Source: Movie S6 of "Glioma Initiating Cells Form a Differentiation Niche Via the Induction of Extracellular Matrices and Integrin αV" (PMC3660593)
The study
The authors isolate glioma initiating cell (GIC) clones from tumours of malignant glioma patients, grow them as floating spheres in neural stem cell medium, and use serum as a standard way to induce differentiation. They test what integrins and extracellular matrix proteins do in this process.

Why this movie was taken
It is one of a set of six time-lapse movies of serum-stimulated GIC spheres treated with integrin-blocking antibodies, integrin-binding peptides or controls. Here the spheres were pre-treated for 30 min with GRGDTP, a peptide containing the integrin-binding RGD motif, and placed in medium with 10% fetal calf serum in a non-coated dish. The matching control peptide is GRGESP, in another movie. Single-panel, greyscale transmitted-light time-lapse with no fluorescent marker visible; the clone is not stated for this movie. The printed clock, apparently hours:minutes:seconds, runs from 00:00:00 to 20:59:32 in the last usable frame. No scale bar is visible in the frames supplied.

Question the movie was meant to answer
How does a GIC sphere behave after serum stimulation when the RGD peptide is present, in its shape, its attachment and any cell movement?

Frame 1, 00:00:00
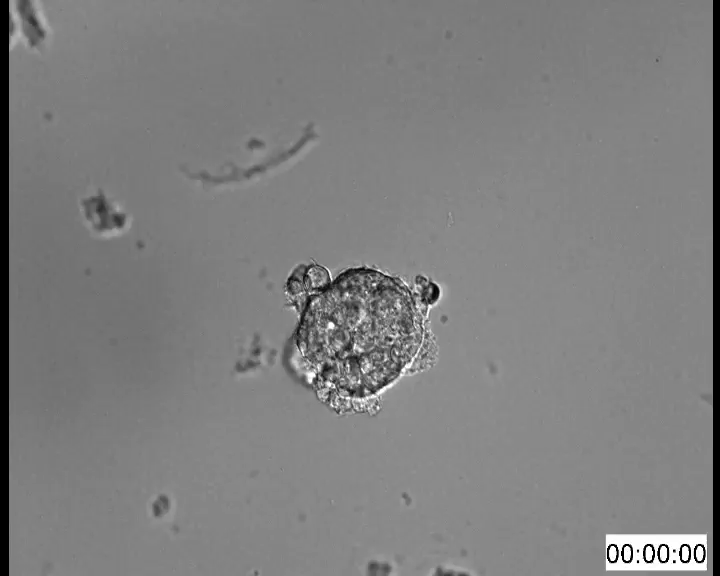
Glioma initiating cells grow in serum-free stem cell medium as floating spheres, holding to one another through cell–cell contacts and probably matrix they secrete themselves. Serum pushes them toward differentiation, and it also brings fibronectin and vitronectin, which can adsorb to bare plastic. Integrins on the outer cells can bind the RGD motif in these proteins, link it to actin and build adhesions; in other adherent cells, this lets a cluster grip, flatten and send cells outward. GRGDTP should occupy RGD-binding integrins such as αvβ3, αvβ5 and α5β1, while leaving laminin- and most collagen-binding integrins largely free. The experiment therefore asks how much of the serum response needs RGD-dependent adhesion.

At time zero the sphere is still a compact, rounded, multilayered aggregate, with a smooth, sharply refractile border that suggests cells tightly held together. A few round cells or small clumps bulge from its rim, some clear and blister-like and one dark and condensed; these may be loosely attached, blebbing or dying cells, which unlabelled optics cannot separate. No cell has spread or migrated onto the surrounding dish, and the close-up beside the sphere shows only bare substrate with scattered particles. Whether the sphere merely rests there or has begun to attach cannot yet be told.

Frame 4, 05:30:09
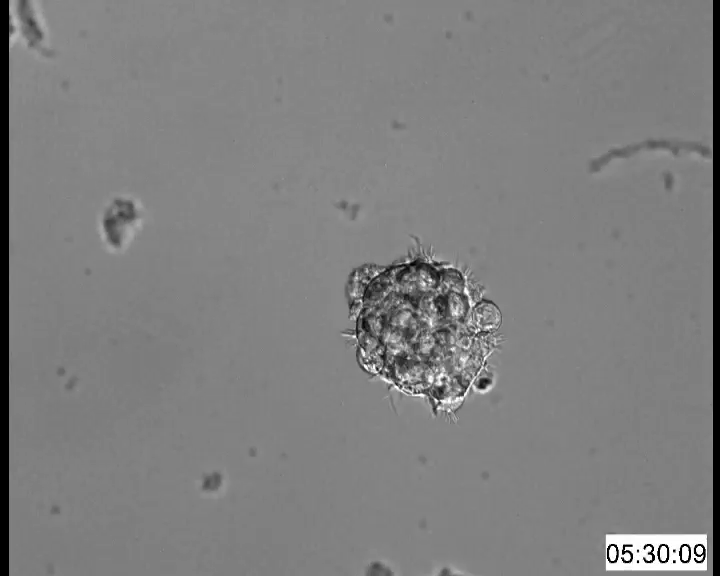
The sphere has responded to serum at its surface but has not converted that response into firm adhesion. By about two hours, the rim cells had pushed out short, stiff-looking spikes in all directions, where only a few fine hairs showed at the start, and these persist. They are probably filopodia, actin bundles that can grow without a substrate; serum lipids and growth factors acting through Rho-family GTPases could drive them.

The aggregate shifted and changed orientation, wandering rather than advancing steadily. It moved again after nearby debris had settled, so drift or rolling fits better than crawling, and it is at most loosely tethered. No cells have flattened or left it, but this says little yet about blocked integrins: in the companion GRGESP movie the sphere is also rounded, spiky, mobile and unspread at this stage.

Individual cells now bulge like cobbles, suggesting cortical contraction or looser cell–cell contacts, although rotation and focus may exaggerate this. The aggregate remains cohesive, so the contacts holding it together persist despite the peptide.

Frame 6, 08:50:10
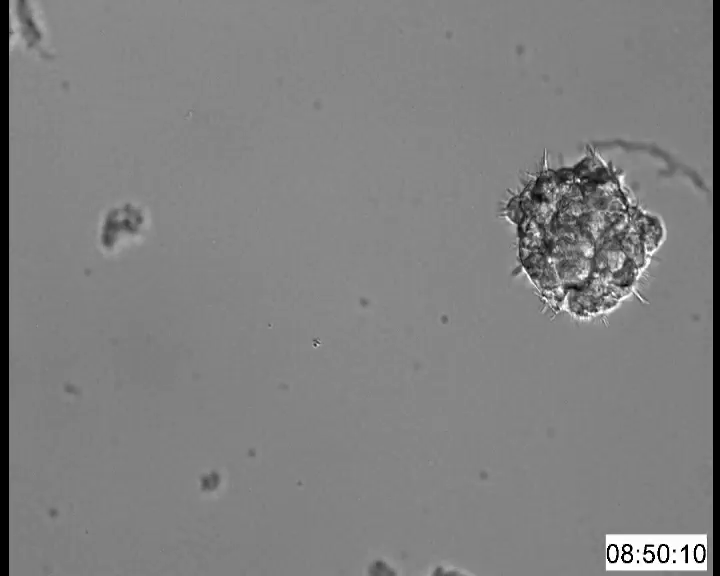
The sphere still has no lasting grip on the dish. It moved about a third of its diameter in the first half of this interval and roughly a full diameter in the second, while larger clumps on the dish stayed put. The two steps share a direction, so the movement is less of a wander than I described earlier. However, the rounded rim cells changed sides or vanished from view, and no flattened leading edge formed, so rolling or drift remains likelier than crawling. Brief, weak traction through spikes or non-RGD integrins cannot be excluded.

The rim cells keep their spikes all around, and some now look longer and coarser, perhaps because filopodia are bundling. Their actin is active, but the spikes have not matured into spreading lamellae. A nearby fibre has shifted and now meets the spikes in projection; the sphere may have pushed or snagged it, though flow could also have moved it.

The dark rim body is gone, either shed or rotated out of view. The other cells remain together.

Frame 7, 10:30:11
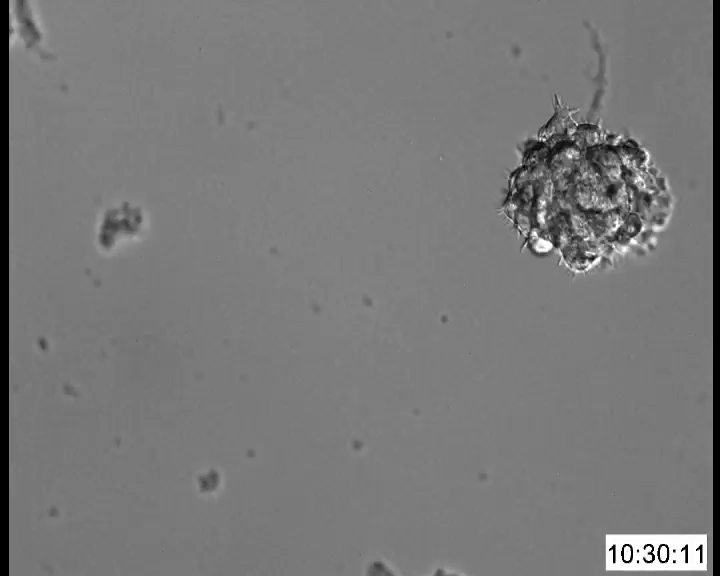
The sphere is still rolling or pivoting rather than gripping the dish. It shifted by only about a quarter of its diameter, less than in the last step, but the pattern of rim cells changed almost completely and one flank now lies out of focus, as expected if the aggregate turned. The nearby fibre swung through roughly a right angle while still meeting the rim in projection, and the larger clumps on the dish stayed put. This strengthens the idea that the sphere's surface has snagged the fibre, though local flow is not excluded.

One rim cell now extends a tapered, star-like process tipped with several spikes. Its actin may be forming a broader protrusion, perhaps with membrane webbed between filopodia, but no spreading on the dish is evident. The surface is more cobbled, and a bright, rounded body sits at the rim; it could be a rounded or dying cell, or one newly turned into view. No cell has visibly migrated away.

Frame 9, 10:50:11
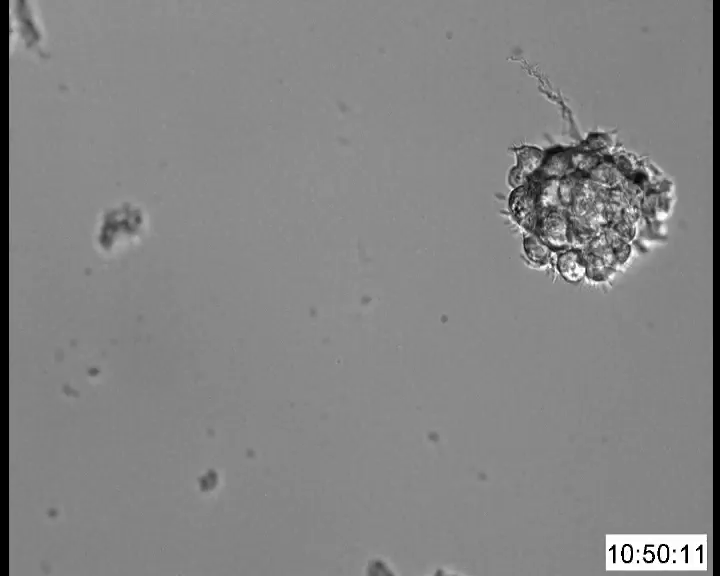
The sphere is still turning without gripping the dish. Its centre shifted by less than a tenth of its diameter, while the fibre's attached end, the dark spot and the bright round body all moved the same way around it, by roughly 15 to 30 degrees over twenty minutes. The fibre's near end stayed at the rim as it swung, so the fibre is now more likely to be caught on the cells than merely swept past. The dark spot also moved toward the edge, suggesting tilt as well as pivoting. Some small loose particles are drifting too, so currents could supply the force.

The star-like process is no longer visible. A spiky rim cell can be followed around in the same direction as the other landmarks and is probably the cell that bore it; it is now a dome with only short spikes, so it has probably drawn the process in rather than turned it into lasting spread. The bright body now looks like a rounded cell with visible contents, though its viability is unclear. Rim cells stand out as separate domes with short filopodia, probably through cortical tension or weaker contacts, partly exaggerated by focus. None has visibly spread or left.

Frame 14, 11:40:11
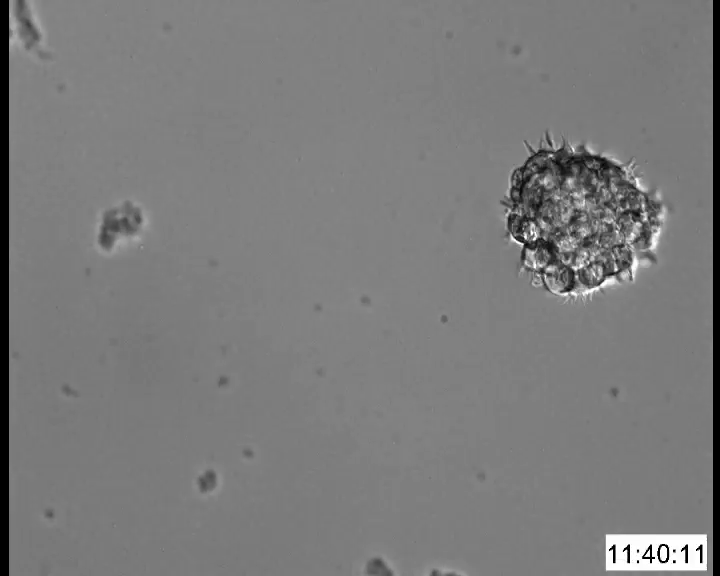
The sphere now turns almost on the spot, still without spreading. The fibre caught at its rim swung on with the cells until about 11:10 and then slightly back by 11:20, while the centre shifted by less than a tenth of the sphere's diameter. Free rolling should have carried it farther, so "rolling" now fits less well than slipping or pivoting, perhaps on a weak contact; the small reversal also suggests rocking rather than steady spinning. Small particles drifted steadily past by nearly a sphere's diameter, so a current could supply the torque, while friction or a weak tether holds the sphere back.

The fibre then became short and faint before disappearing. It was probably carried out of view by further turning or tilt, although release is possible. Without it there is no independent landmark, and change in the surface pattern alone cannot separate turning from cells shifting against one another.

Rim cells facing one side now show longer, tapered filopodia, either newly extended or turned into profile. Their actin remains active after eleven hours, yet no cell has formed a visible lamella on the dish or left. The outline looks somewhat rounder, but turning prevents reading this as compaction.

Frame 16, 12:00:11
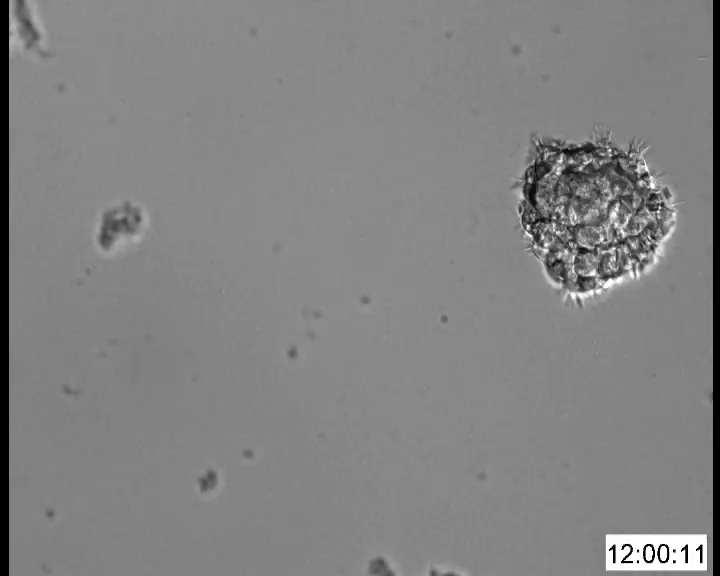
The sphere stays almost in place, still without spreading or anchoring visibly. Its centre shifted by less than a tenth of its diameter while loose particles drifted past by half a diameter or more, so something now holds it back, perhaps friction or a weak contact. Its surface pattern was replaced at each ten-minute step, but this no longer demonstrates turning: in the companion GRGESP movie, a sphere visibly anchored by spreading arms changes its surface pattern just as fast. Cells may be rearranging, the sphere may be tilting, or both.

A large, smooth-edged bulge and a small clear vesicle appeared at opposite rims, then were gone from view within ten minutes. They may have been blebs, where pressure lifts membrane off the actin cortex, but tilt could equally have brought rounded cells into profile and away again.

Filopodia now stand in tufts on separate rim cells, suggesting that each cell organises its own actin protrusions. Deeper grooves outline individual cells, perhaps through cortical tension, though a new viewing angle may contribute. The cells remain together, and none has visibly migrated out.

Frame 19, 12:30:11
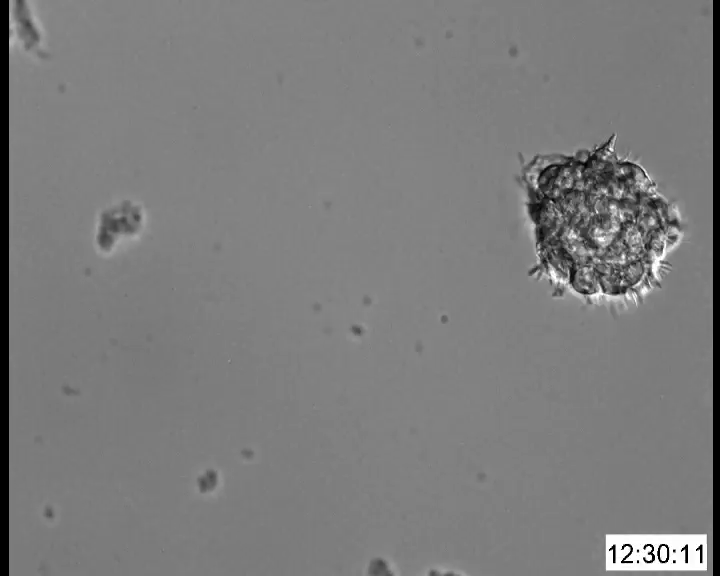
The sphere holds its place, but it still shows no firm attachment. Its surface changed strongly in the first ten minutes. For the next twenty, a few rim landmarks stayed in nearly the same places: a spike, a round cell on the opposite rim, and a thin curved strand along one shoulder. Its centre again moved less than a tenth of its diameter. By 12:20 a small blurred stub also stands out below the plane of focus at the lower flank, and it is still there at 12:30; it could be a cell process reaching toward the dish, or debris. The inner pattern kept changing, so cells are rearranging or some tilt continues. A nearby particle paused, then moved about half a sphere diameter as the rim changed less, so a current alone explains these changes poorly. Weak, RGD-independent contacts or snagged strands could be steadying the sphere.

The retained spike now looks broader and tapered, perhaps because filopodia bundled or membrane filled in between them. The strand could be a stretched cell process, secreted matrix or the fibre returning to view. Rim cells remain domed and joined, and none has spread onto the dish or left, so their active actin still has not yielded visible traction.

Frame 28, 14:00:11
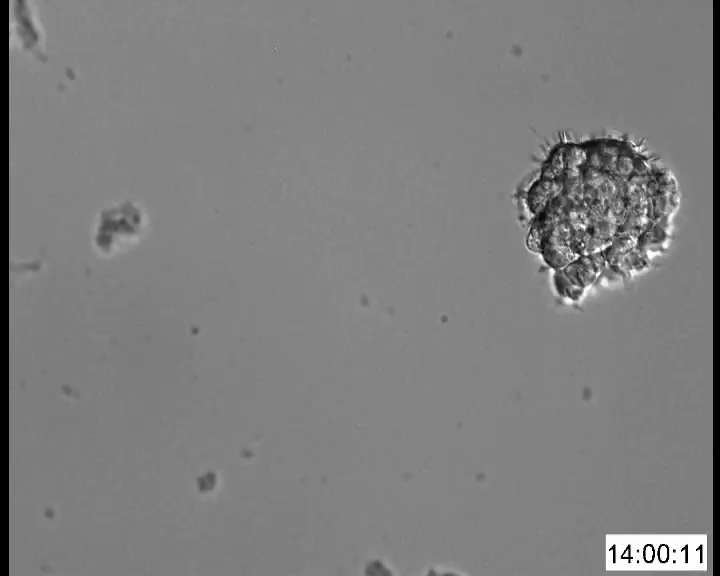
The sphere remains cohesive and unspread, but it may be lightly held. Around 13:20 its centre shifted by about a tenth of its diameter while the surface pattern changed sharply, and by 13:40 it had come back, as a tethered body might after being pushed. The blurred stub at the lower flank kept nearly the same place on the dish for most of this time, including during that shift, so it may be a cell process holding on below the plane of focus, although debris under the sphere is possible. The spike and curved strand persisted until about 13:00, then disappeared as the pattern changed. Loose particles kept drifting by, so a current acting against a weak contact is plausible.

The broad spike resolved into several separate filopodia at the same place within twenty minutes. A converging bundle therefore fits better than my earlier suggestion of membrane filling in between them, although tilt could have changed its appearance.

By the end, a small group of cells projects beyond the rim, next to a deep notch and directly over the place of the stub. It may reflect local loosening of cell–cell contacts or pull toward that point, though tilt could also expose an existing lobe. These cells are still rounded and joined to the sphere, with no visible lamella, so this is not yet outward migration.

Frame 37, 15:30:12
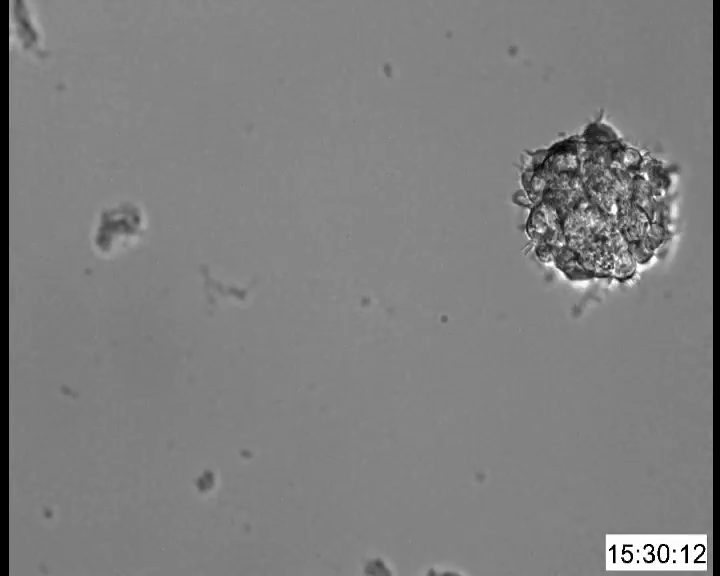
The sphere has begun to show thin projections that hold their places near the dish, though it still sends no cells out. The projecting group I suggested might reflect loosening had become less prominent within ten minutes and was gone from view by 14:30, so tilt, or cells drawing back in, now explains it better than lasting loosening. Meanwhile blurred projections, lying outside the focal plane, appeared along the top rim and its shoulder by 14:20 and stayed at roughly the same sites over the next half hour or more. From about 15:00 a blurred, branched strand extends beyond the lower edge with its tip fixed, and a second blurred spot persists beside it, while the cells above change pattern.

Fixed sites under changing cells fit weakly held cell processes, through RGD-independent receptors or integrins that escaped the peptide; matrix or trapped debris is not excluded. The sphere's centre barely moved while free particles drifted past, and the surface change more probably reflects rearrangement or tilt than the whole sphere turning.

Rim cells remain domed, with filopodia, and one caps the rim beneath a spiky tuft. In the companion GRGESP movie the sphere has broad arms of cells by this time, so the lack of spreading here is consistent with RGD-dependent adhesion being blocked.

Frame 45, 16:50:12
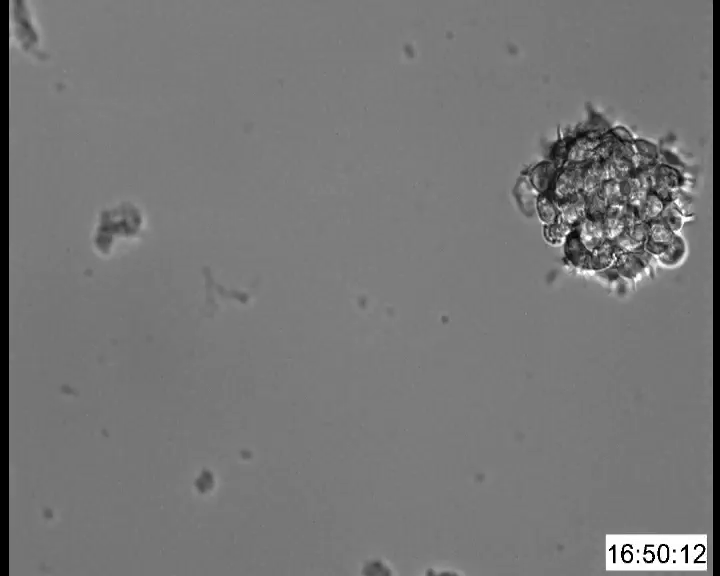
The sphere stays in place on several persistent projections without sending cells out, and one rim cell has made its most sheet-like protrusion yet. By 16:10 a thin, pale, pointed extension with faint ribs stood out from one flank. It persisted to 16:50, becoming blunter and shifting a short way around the rim. It could be a membrane veil stretched between filopodia, where branched actin fills in behind bundled spikes, or a swollen, pale cell or bleb. It did not widen over the dish, so it had not gained firm traction.

The branched strand kept its tip at one spot until 16:10 and was gone from view by 16:20, probably retracted or released. The sphere's centre barely moved afterward, so it was not the only hold: the second blurred spot beside it stayed where it was and looks like a short rod by 16:40, and a projection at the top rim also persists and lengthens slightly. These lie outside the focal plane and could be cell processes resting on the dish.

Several rim cells kept their places in the last ten minutes, after earlier rearrangement or tilt. Cells look rounder and more distinct, consistent with cortical tension or weaker contacts, but the aggregate holds together.

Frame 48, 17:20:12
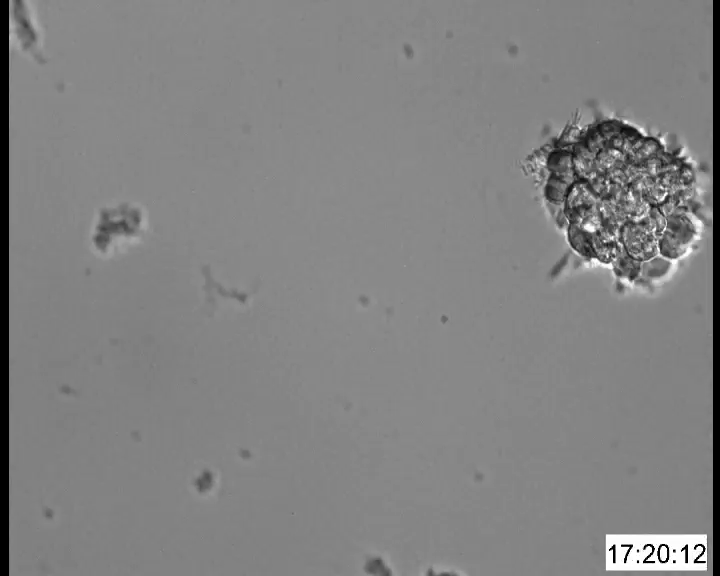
The sphere remains cohesive and nearly stationary, and parts of its edge stay fixed while the cells above them rearrange or tilt. The pale protrusion stayed on the same flank until 17:10, becoming angular and then ragged, while the cells beside it changed. By 17:20 a granular, finely spiky fringe stands slightly higher on that flank; the veil may have retracted or collapsed into filopodia, or another cell may have come into view.

The blurred projections around the rim again kept roughly the same places while the surface pattern changed, and the rod-like one now looks longer. Its site has been occupied since about 15:00, which makes drifting debris unlikely. They lie outside the focal plane and could be processes making weak contacts with the dish, perhaps through RGD-independent receptors, although material stuck to the dish remains possible.

Large, smooth domes and one clear, rounded body now bulge from the lower rim, possibly swollen cells or blebs. No cell has visibly flattened or migrated away.

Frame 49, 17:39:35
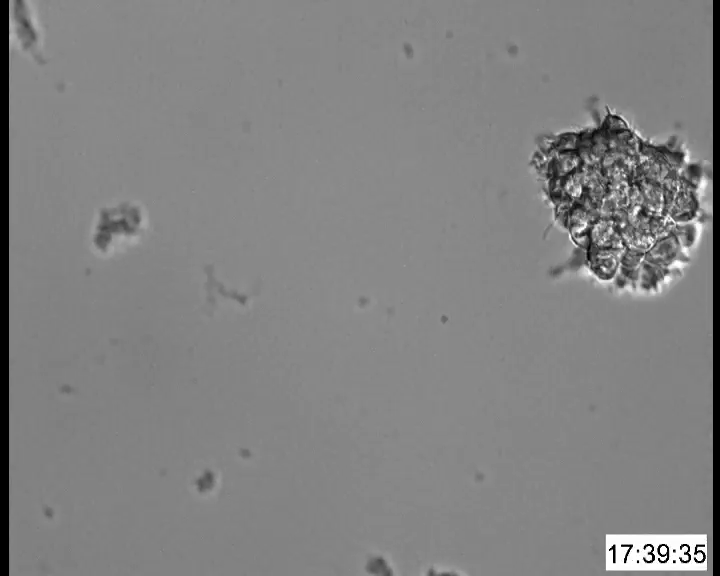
Parts of the sphere's edge may now be making weak, persistent contacts with the dish, although the aggregate still isn't spreading. The blurred projections at several points around the rim have kept their places while the cells above them changed pattern again. The rod-like one now has a broader base that appears to join the sphere, making a cell process more likely than loose debris. These projections lie outside the focal plane and could be actin-rich processes held by RGD-independent receptors, or by RGD-binding integrins that escaped the peptide; adhesion itself is not visible.

The outline has become more angular, with one peaked, spike-tipped cell standing above indented flanks. Local tension between held points could produce this, but tilt could too. The granular fringe is shorter and more compact, suggesting retraction or reorientation.

The smooth domes and clear body on the lower rim have given way to smaller, spiky cells, so I cannot tell whether they shrank or turned away. No cell has left the sphere.

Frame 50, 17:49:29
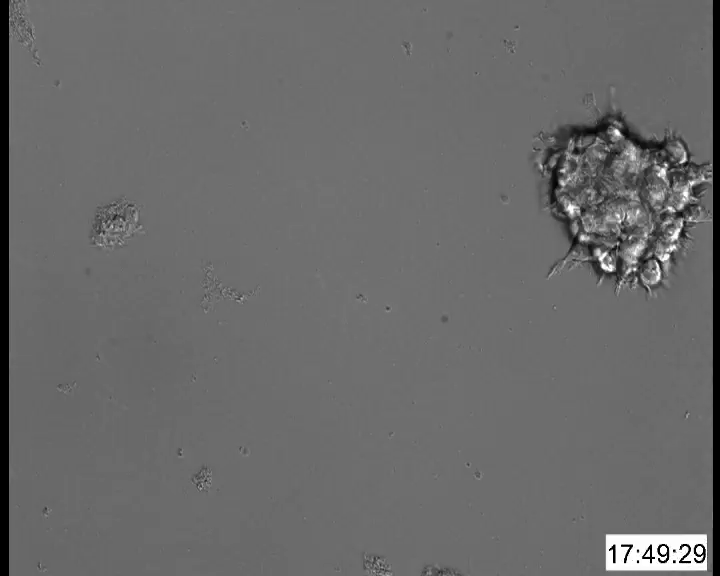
The sphere probably touches the dish through a set of narrow, actin-rich processes, though it still hasn't spread. The focus has moved down, so the clumps on the dish are now sharp, and the blurred projections sharpen with them at the same places around the rim. This puts them at or near dish level. The rod-like one resolves into a tapered, forked process about a quarter of the sphere's diameter long, continuous with a rim cell and edged with fine spikes, so it is a cell process rather than debris. Others reach out from the opposite flank.

The forked process ends where the blurred spot had stood since about 15:00, so this hold has probably lasted nearly three hours. RGD-independent receptors or incompletely blocked integrins could maintain such contacts, but adhesion is still inferred. Because the earlier views focused higher, further contacts at the base may have been hidden.

The altered cell texture and apparently abundant spikes mainly reflect refocusing, not ten minutes of growth. No broad lamella or departing cell is visible.

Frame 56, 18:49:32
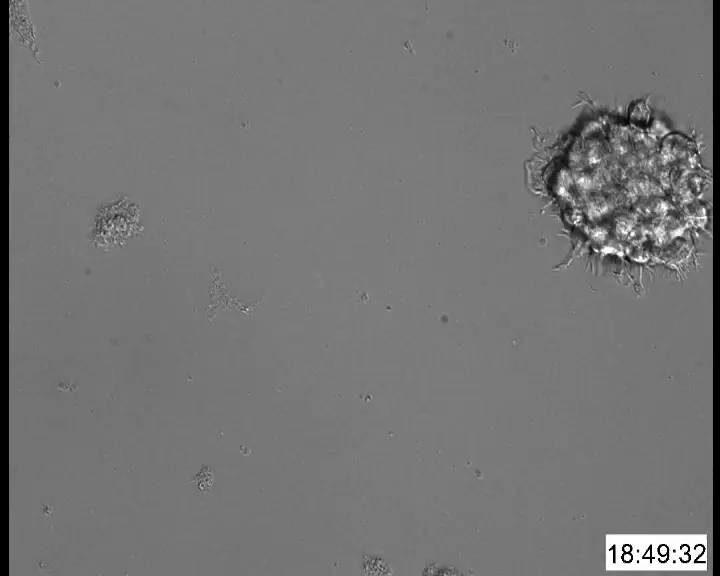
One rim cell has now spread a thin sheet close to the dish, the clearest lamella-like protrusion so far, but it did not pull the cell out of the sphere. A ribbed, pointed extension at 17:59 widened into a smooth-edged fan by 18:19, turned angular by 18:29, then narrowed and drew back partway. Branched actin probably pushed the sheet out between filopodia, and weak adhesion may have let contraction or membrane tension retract it; a flattened bleb is less likely given the ribs and angular edge. The pale extension seen from 16:10 on this flank was probably a similar sheet.

The forked process shortened to a thin twig by about 18:20, and a slender branched process occupies nearly the same place at the end, so these contacts seem to be remodelled. The outline is rounder as indentations disappeared, and domed cells above continue to change, through rearrangement or tilt. The sphere's position barely changed. GRGDTP has not abolished protrusion, but stable spreading and outward migration are still not seen.

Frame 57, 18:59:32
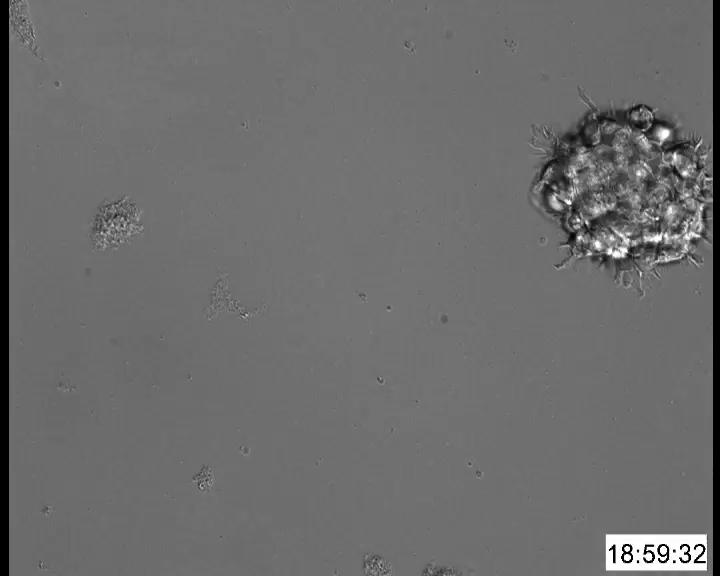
The sphere's margin now behaves as if held at several points while the cells above it keep rearranging. The top rim's round cell, a small round cell on the lower flank and the processes at the lower rim all kept roughly the same places as the surface pattern changed. That argues against whole-sphere turning in this interval; upper cells may be shifting over a lightly held base, although tilt or focus could contribute.

The fan-like sheet has withdrawn further, leaving a low, smooth, pale border along the same flank. Its actin network probably failed to gain lasting traction, so contraction or membrane tension drew it back, while the spiky tuft beside it persisted. A process on the upper rim now looks longer and straighter, and a small loop has appeared between the lower processes, perhaps membrane spanning filopodia or a bleb.

These contacts are still remodelling rather than maturing into stable spreading, and no cell has visibly left.

